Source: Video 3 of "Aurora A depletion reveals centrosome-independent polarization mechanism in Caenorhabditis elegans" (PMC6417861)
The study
The authors examine how the one-cell C. elegans embryo sets up its anterior-posterior axis, and test the roles of the kinase AIR-1 (Aurora A), centrosomes and cell shape, combining live imaging, RNAi and a physical model.

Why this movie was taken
To test whether cell shape matters, embryos were squeezed before symmetry breaking into equilateral triangular PDMS micro-chambers, about 40 µm in side length and 25 µm deep. This embryo is the control for air-1(RNAi) embryos filmed the same way. Left: DIC (transmitted light). Right: merged fluorescence. Red is RFP::NMY-2 (non-muscle myosin, marks the cortical acto-myosin network). Green is both GFP::PAR-2 (posterior polarity protein) and GFP::SAS-7 (marks centrioles/centrosomes). According to the methods, frames are 10 s apart and fluorescence is a maximum projection of a z-stack covering 20 µm. The printed clock (min:s) runs from 00:00 to 09:50. No scale bar is shown.

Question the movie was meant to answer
In a control embryo forced into a triangular shape, does PAR-2 accumulate at the cell edge, and if so in how many places, and where relative to the corners and the centrosomes?

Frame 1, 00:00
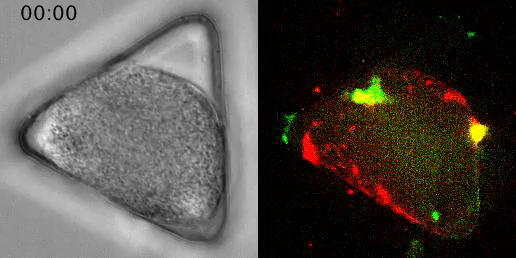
This is a one-cell C. elegans embryo whose cortex is deciding which end becomes posterior. Before polarity, anterior PAR proteins occupy the membrane and exclude PAR-2, over a contractile acto-myosin cortex. In ordinary zygotes, the sperm-derived centrosomes, acting through AIR-1, locally weaken contractility; cortical flow then carries myosin and anterior PARs away, and PAR-2 loads onto the cleared membrane. Work on AIR-1 depletion shows that PAR-2 can instead load without centrosomal guidance, often at two poles (PMC9799973). The triangle asks whether a control cell still follows its centrosomes when shape offers several corners.

Here the cell fills two corners but rounds off short of the third, so its own outline has unequal curvature. The cortex already looks uneven: NMY-2 forms coarse patches along one long side and on part of the rounded edge, but is sparse around one occupied corner. Near that corner lies a compact GFP spot, probably SAS-7 at the centrioles, and a faint GFP line on the adjacent edge may be early PAR-2. Symmetry breaking may therefore be starting, though one frame cannot show flow. The dense, GFP-free NMY-2 wedge in the other occupied corner is possibly a polar body rather than cortex; the unconfined control carries similar NMY-2-bright, GFP-poor bodies at its anterior. The two large bodies carrying both signals lack that pattern and are more likely debris than PAR-2 domains.

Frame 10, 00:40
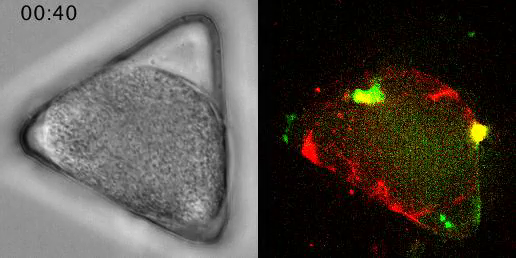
The zygote now appears to be breaking symmetry at the corner that holds its centrosomes. The compact GFP spot resolves into two close foci, as expected for SAS-7 on the paired sperm centrioles, and shifts slightly deeper into that corner. NMY-2 gathers into a faint arc across the cell just inside the corner, joining the myosin-rich long side toward the opposite edge. Because the stack is projected, this arc is probably the rim of a myosin-poor patch on the broad cortical face, as expected if contractility is weakening locally.

On the rounded edge, an NMY-2 patch slides progressively away from this corner, by roughly 2 µm, suggesting cortical flow; patches on the long side show little net movement. PAR-2 strengthens along the edge just beside the corner, so the faint line noted earlier does look like early loading. No second PAR-2 domain is visible. Centrosomes and high curvature coincide here, so their contributions cannot yet be separated.

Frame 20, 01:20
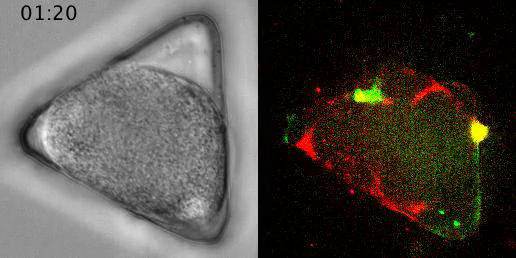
The zygote continues to polarise around its centrosomes, and myosin is now clearing over a wider region. On the rounded edge, NMY-2 draws about 2-3 µm farther from the centrosome corner and forms a curved band, leaving only a faint cell outline where there was myosin before. This strengthens the case for cortical flow, probably pulled by the contractile cortex that remains. The arc across the corner fades, while NMY-2 persists in a clump on the long side, so clearing is uneven. In the far corner, NMY-2 stays concentrated and shifts slightly toward the tip.

The two SAS-7 foci roughly double their separation, to about 3-4 µm, showing the centrosomes moving apart while both remain near the corner. PAR-2 stays on the adjacent edge and now faintly traces the membrane around the corner tip, consistent with loading onto cleared cortex. There is still one convincing PAR-2 domain, and the other occupied corner remains myosin-rich, so high curvature alone is not attracting PAR-2.

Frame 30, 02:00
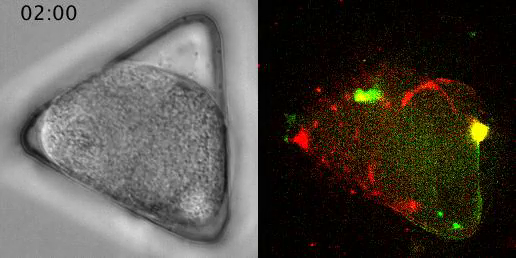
The zygote is extending its myosin-poor region away from the centrosome corner, and the cortex is beginning to remodel where myosin collects. On the rounded edge, the inner end of the NMY-2 band moves about 2 µm farther from that corner, roughly 3 µm/min, which fits continuing cortical flow. The band also lengthens into an arch, with a second strand nearer the outline. It may mark a shallow fold in the unsupported surface, although projection could overlay strands from different depths.

Along the long side, continuous NMY-2 breaks into weaker patches. The clump nearest the centrosomes persists and shifts about 1 µm away from them, while a patch farther along fades and re-forms, suggesting local myosin turnover as well as transport. The opposite corner keeps its compact NMY-2 accumulation.

PAR-2 remains a single, faint domain along the adjacent edge and around the centrosome corner, without clear strengthening. The SAS-7 foci stay about 3-4 µm apart in that corner, so the spatial cue is stable while the cortex reorganises.

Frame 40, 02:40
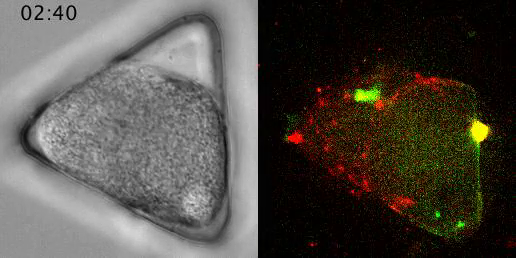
The zygote keeps moving its contractile cortex away from the centrosome corner. On the rounded edge, the strand of the NMY-2 arch facing that corner fades until only a faint outline remains, while the outer band stays bright. The inner strand thins, and a compact NMY-2 patch at its far end strengthens, so myosin is probably both flowing and disassembling. On the long side, the clump nearest the centrosomes shifts another 1-2 µm away, and a continuous strand farther along breaks into foci, leaving the myosin-poor region wider on both flanks.

The cell also advances about 1-1.5 µm into the far corner, perhaps because flow or cortical tension is redistributing cytoplasm. The NMY-2 wedge there moves with it and shrinks into a compact body, as expected of something attached to the cell surface, such as a polar body, rather than a cortical patch that is merely contracting.

PAR-2 begins to spread onto both vacated flanks: its line lengthens along the long side and a faint one appears on the rounded shoulder. At the same time the stretch of adjacent edge closest to the centrosomes, where PAR-2 was strongest, dims. PAR-2 is therefore redistributing as the cortex clears, with loading close behind the retreating myosin. The SAS-7 foci separate slightly, to about 4-4.5 µm, but stay in that corner.

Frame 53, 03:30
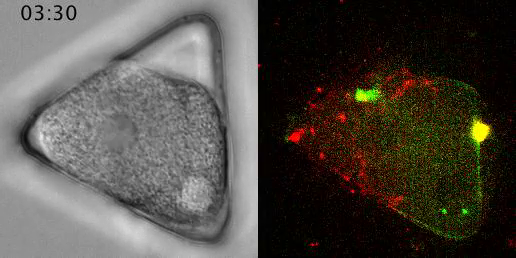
The zygote now appears to be filling its cleared cortex with PAR-2 while myosin keeps withdrawing. PAR-2 strengthens along the long side, up to the remaining NMY-2 clump, and on the vacated part of the rounded edge; the line on the adjacent edge persists but keeps dimming where it meets the centrosome corner. These probably form one spreading domain rather than new sites, as expected if PAR-2 loads where anterior PARs have been displaced.

On the rounded edge, the NMY-2 band's near end retreats about 3 µm, and its inner patch disperses. Late in this interval the free surface kinks inward by roughly 1 µm where the band meets the outline, so myosin is probably pinching the unsupported membrane at the border, a shallow pseudocleavage-like notch. The long-side clump shifts only about 1 µm and shrinks, so myosin disassembly probably contributes alongside flow.

The SAS-7 foci move about 1.5-2 µm inward, beside a rounded zone that is probably the male pronucleus; their axis rotates and projected spacing shortens to about 3.5 µm. A smooth disc emerging toward the far corner is probably the maternal pronucleus enlarging or entering focus.

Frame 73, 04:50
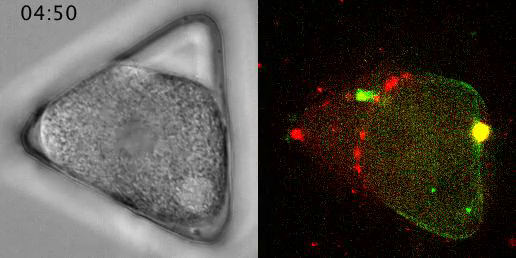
The zygote is settling into two cortical domains: one continuous PAR-2 domain around the centrosome corner and a myosin-bearing cap toward the far corner. PAR-2 strengthens mainly over the rounded shoulder, where it becomes brightest, and modestly along the long side, while the adjacent edge holds steady; this supports a single spreading domain. The long-side NMY-2 clump disappears and small foci in the cap fade, while scattered NMY-2 condenses into a row of bright foci across the cell, roughly in line with the rounded-edge patch. This row hardly moves once formed, so the boundary may be stabilising. Where the patch meets the free edge, the surface stays notched by up to about 1 µm with the cap bulging beside it, so this is probably a weak, one-sided pseudocleavage furrow; the unconfined control makes a much deeper one.

The SAS-7 foci separate to about 7 µm, flanking the presumed male pronucleus, and the maternal pronucleus shifts about 3 µm toward them, probably starting microtubule-based migration. The cell draws back 1.5-2 µm from the far tip, leaving the NMY-2 body almost fixed there, so that body may be only loosely tethered to the cell.

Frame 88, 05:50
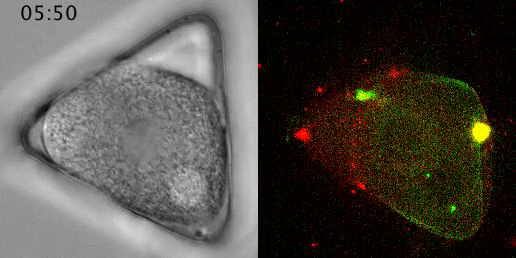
The zygote has nearly stopped expanding its PAR-2 domain and is now dismantling the coarse myosin structures at its border. The row of NMY-2 foci across the cell fades over the minute with only slight drift, as does the rounded-edge patch. NMY-2 does not rise across the cap as a whole; only the strip beside the border grows slightly more diffuse, and one small focus forms where the row meets the long side. Myosin is therefore probably dispersing locally rather than flowing onward. The notch in the rounded edge becomes shallower as its patch fades, as expected if that myosin had been holding it, so the weak furrow is relaxing rather than ingressing.

PAR-2 still forms one continuous domain around the centrosome corner and brightens toward its far end on the rounded shoulder, even as the centrosomes leave. The SAS-7 pair moves about 2 µm inward with the male pronucleus and its axis rotates by roughly 20°, while spacing stays near 7 µm; astral microtubules probably drive this. The presumed maternal pronucleus moves only about 1 µm.

The far-tip NMY-2 body shifts about 1 µm with the retracting cell, which suggests that it is attached to the surface, as a polar body would be.

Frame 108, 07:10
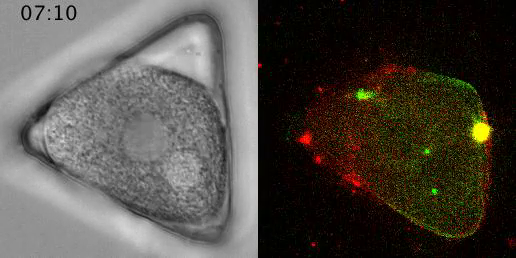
The zygote is bringing its two pronuclei together while its polarity borders hold still. The male pronucleus moves about 3 µm inward and the midpoint of the SAS-7 pair about 4 µm, with spacing near 7 µm. The pair's axis rotates by about 25-30°, much of this in a late swing of the centrosome nearer the corner. One centrosome now sits in the gap between the pronuclei and the other on the flank of the male pronucleus toward the long side. The maternal pronucleus has become a sharp, round disc but moves only about 1 µm more. Microtubule pulling therefore probably acts mainly on the male complex during this interval; the pronuclei are close but not clearly in contact.

PAR-2 remains one continuous domain with little change in its border, so it no longer needs nearby centrosomes to persist. Within it, though, NMY-2 returns: a thin outline rises around the centrosome corner and along the adjacent edge, while PAR-2 on that edge dims a little and brightens on the shoulder. The old posterior cortex may be regaining some myosin as the centrosomes move away. In the cap, the row across the cell fades to traces, NMY-2 broadens into a patch at the long-side border, and a new focus appears nearer the far tip, so myosin is regrouping as well as dispersing. The notch on the rounded edge is gone.

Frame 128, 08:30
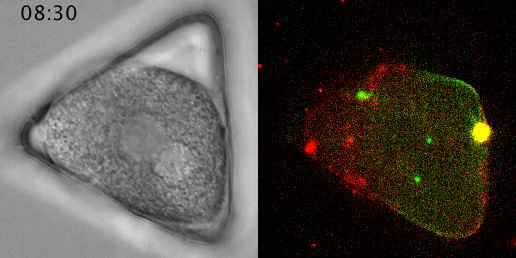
The zygote now appears to have brought its two pronuclei together, with its polarity borders unchanged. The male pronucleus advances about 2 µm, while the maternal disc moves less than 1 µm, and their outlines now abut. The SAS-7 pair keeps its spacing near 7 µm, but its axis turns roughly 25-30°, with the centrosome nearer the PAR-2 corner travelling farther. The pair now flanks the contact zone, at about 70° to the line joining the pronuclei. Aster microtubules and dynein probably drive this, as they do in unconfined zygotes (PMC5838244).

PAR-2 remains a single domain with steady borders, but NMY-2 keeps accumulating on the edge inside it, around the centrosome corner and along the adjacent edge, without displacing PAR-2. Inside the cap, NMY-2 gradually builds a strand running inward from the rounded edge, and a focus appears mid-cell and persists. With the broad long-side patch, these roughly re-form a row near the border, probably local myosin reassembly, though no furrow ingresses. The small focus near the far tip fades, while the tip body slides nearly 2 µm along the cell surface.

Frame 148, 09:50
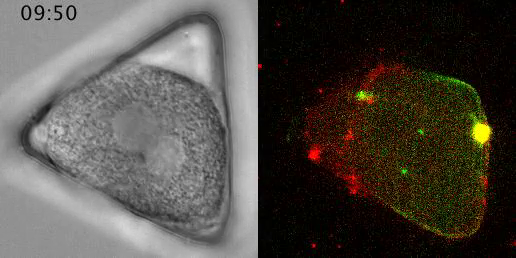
The zygote is now carrying its paired pronuclei and centrosomes toward the cell centre. The SAS-7 pair stays about 7 µm apart while its midpoint moves 2-2.5 µm away from the PAR-2 corner. The centrosome nearer that corner moves first, turning the pair's axis by about 20°; the other follows late, undoing most of the turn. The abutting pronuclei shift 1.5-2 µm together, so the maternal one is carried back part of the way it came. This is probably the start of centration, with dynein pulling on microtubules, but the lasting rotation that aligns the spindle with the polarity axis is not seen.

NMY-2 persists as a row at the border, with the mid-cell focus nearly fixed and the long-side patch more compact. On the edge within the PAR-2 domain, the NMY-2 outline gathers into a few bright foci along the adjacent edge, where PAR-2 is now dimmer; the domain stays continuous and no furrow forms.

PAR-2 thus ends as one domain covering about half of the cell outline, from the long side, round the corner where the centrosomes began, along the adjacent edge and over the rounded shoulder. Its midpoint lies on the adjacent edge, not at the corner tip, and its brightest part is the shoulder. The other occupied corner never gains PAR-2, so its curvature alone was insufficient here, although centrosomes and curvature coincided where loading began.

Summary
The zygote polarises by weakening contractility near its centrosomes: the remaining cortex pulls myosin away, and PAR-2 loads where anterior PARs are presumably displaced (not imaged). At 00:00 NMY-2 is already sparse around the centrosome corner, and a faint PAR-2 line lies on the adjacent edge, so symmetry breaking may predate the movie. From 00:40 to 03:30, NMY-2 retreats along the rounded edge, probably by flow, while myosin on the long side mainly breaks up. PAR-2 follows around the corner, along the long side and, from about 02:40, onto the rounded shoulder, forming one continuous domain by 04:50. From about 03:10 to 05:20 a notch up to about 1 µm deep marks where the myosin band meets the free edge, probably a weak pseudocleavage furrow, and then relaxes. The PAR-2 borders then hold to 09:50, although the centrosomes move inward and NMY-2 returns to the edge inside the domain. The SAS-7 foci separate to about 7 µm by 04:50. Both pronuclei approach, each moving roughly 4-5 µm between 03:30 and 07:10; they appear to abut by 08:30, and the joined pair shifts by 09:50 as its centrosomes near the cell centre.

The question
Yes: PAR-2 accumulates at the cell edge in one domain. It starts on the edge beside the centrosomes (00:00 to 01:20), extends round their corner by about 02:00, reaches the rounded shoulder by 03:30 and remains single from 04:50 to 09:50. By the end it covers about half the outline, with its midpoint on the adjacent edge rather than at the corner tip. A review of the work reports that control zygotes in triangles placed PAR-2 along one side in about half of cases and at a corner in the other half (PMC7848089); this embryo fits the first class. The far occupied corner never gains visible PAR-2; the cell does not fill the third. The movie answers number and location clearly. It only partly separates the cues, because centrosomes and curvature coincide where loading begins; this is one cell without its air-1(RNAi) comparison.

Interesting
1. PAR-2 ends brightest on the rounded shoulder, far from the centrosomes' starting corner and where NMY-2 was rich at 00:00, while the adjacent edge that loaded first dims. The cell surface bends sharply there, and high curvature has been proposed to favour PAR-2 (PMC7848089); alternatively the unsupported membrane may be folded or seen edge-on. The brightness is clear, the cause uncertain. Test: measure PAR-2 against a membrane marker, slice by slice.

2. Myosin leaves differently on the two flanks: a moving band on the rounded edge, fragmentation on the long side. Wall contact might resist flow, favouring local disassembly; the notch also forms only on the free edge. Moderately sure of the difference, since projection mixes depths. Test: track single NMY-2 foci at the cortical plane, in chambers with varied contact.

3. NMY-2 returns to the edge inside the PAR-2 domain from about 05:50, strongest along the adjacent edge, and gathers into foci by 09:50. The unconfined control shows no such rise up to about 09:00, though the two movies may not be staged alike. The centrosomes' inhibition may fade as they leave, or wall contact may favour myosin there. Sure of the rise, unsure of the cause. Test: image NMY-2 with ECT-2 in triangles while holding the centrosomes near the cortex.

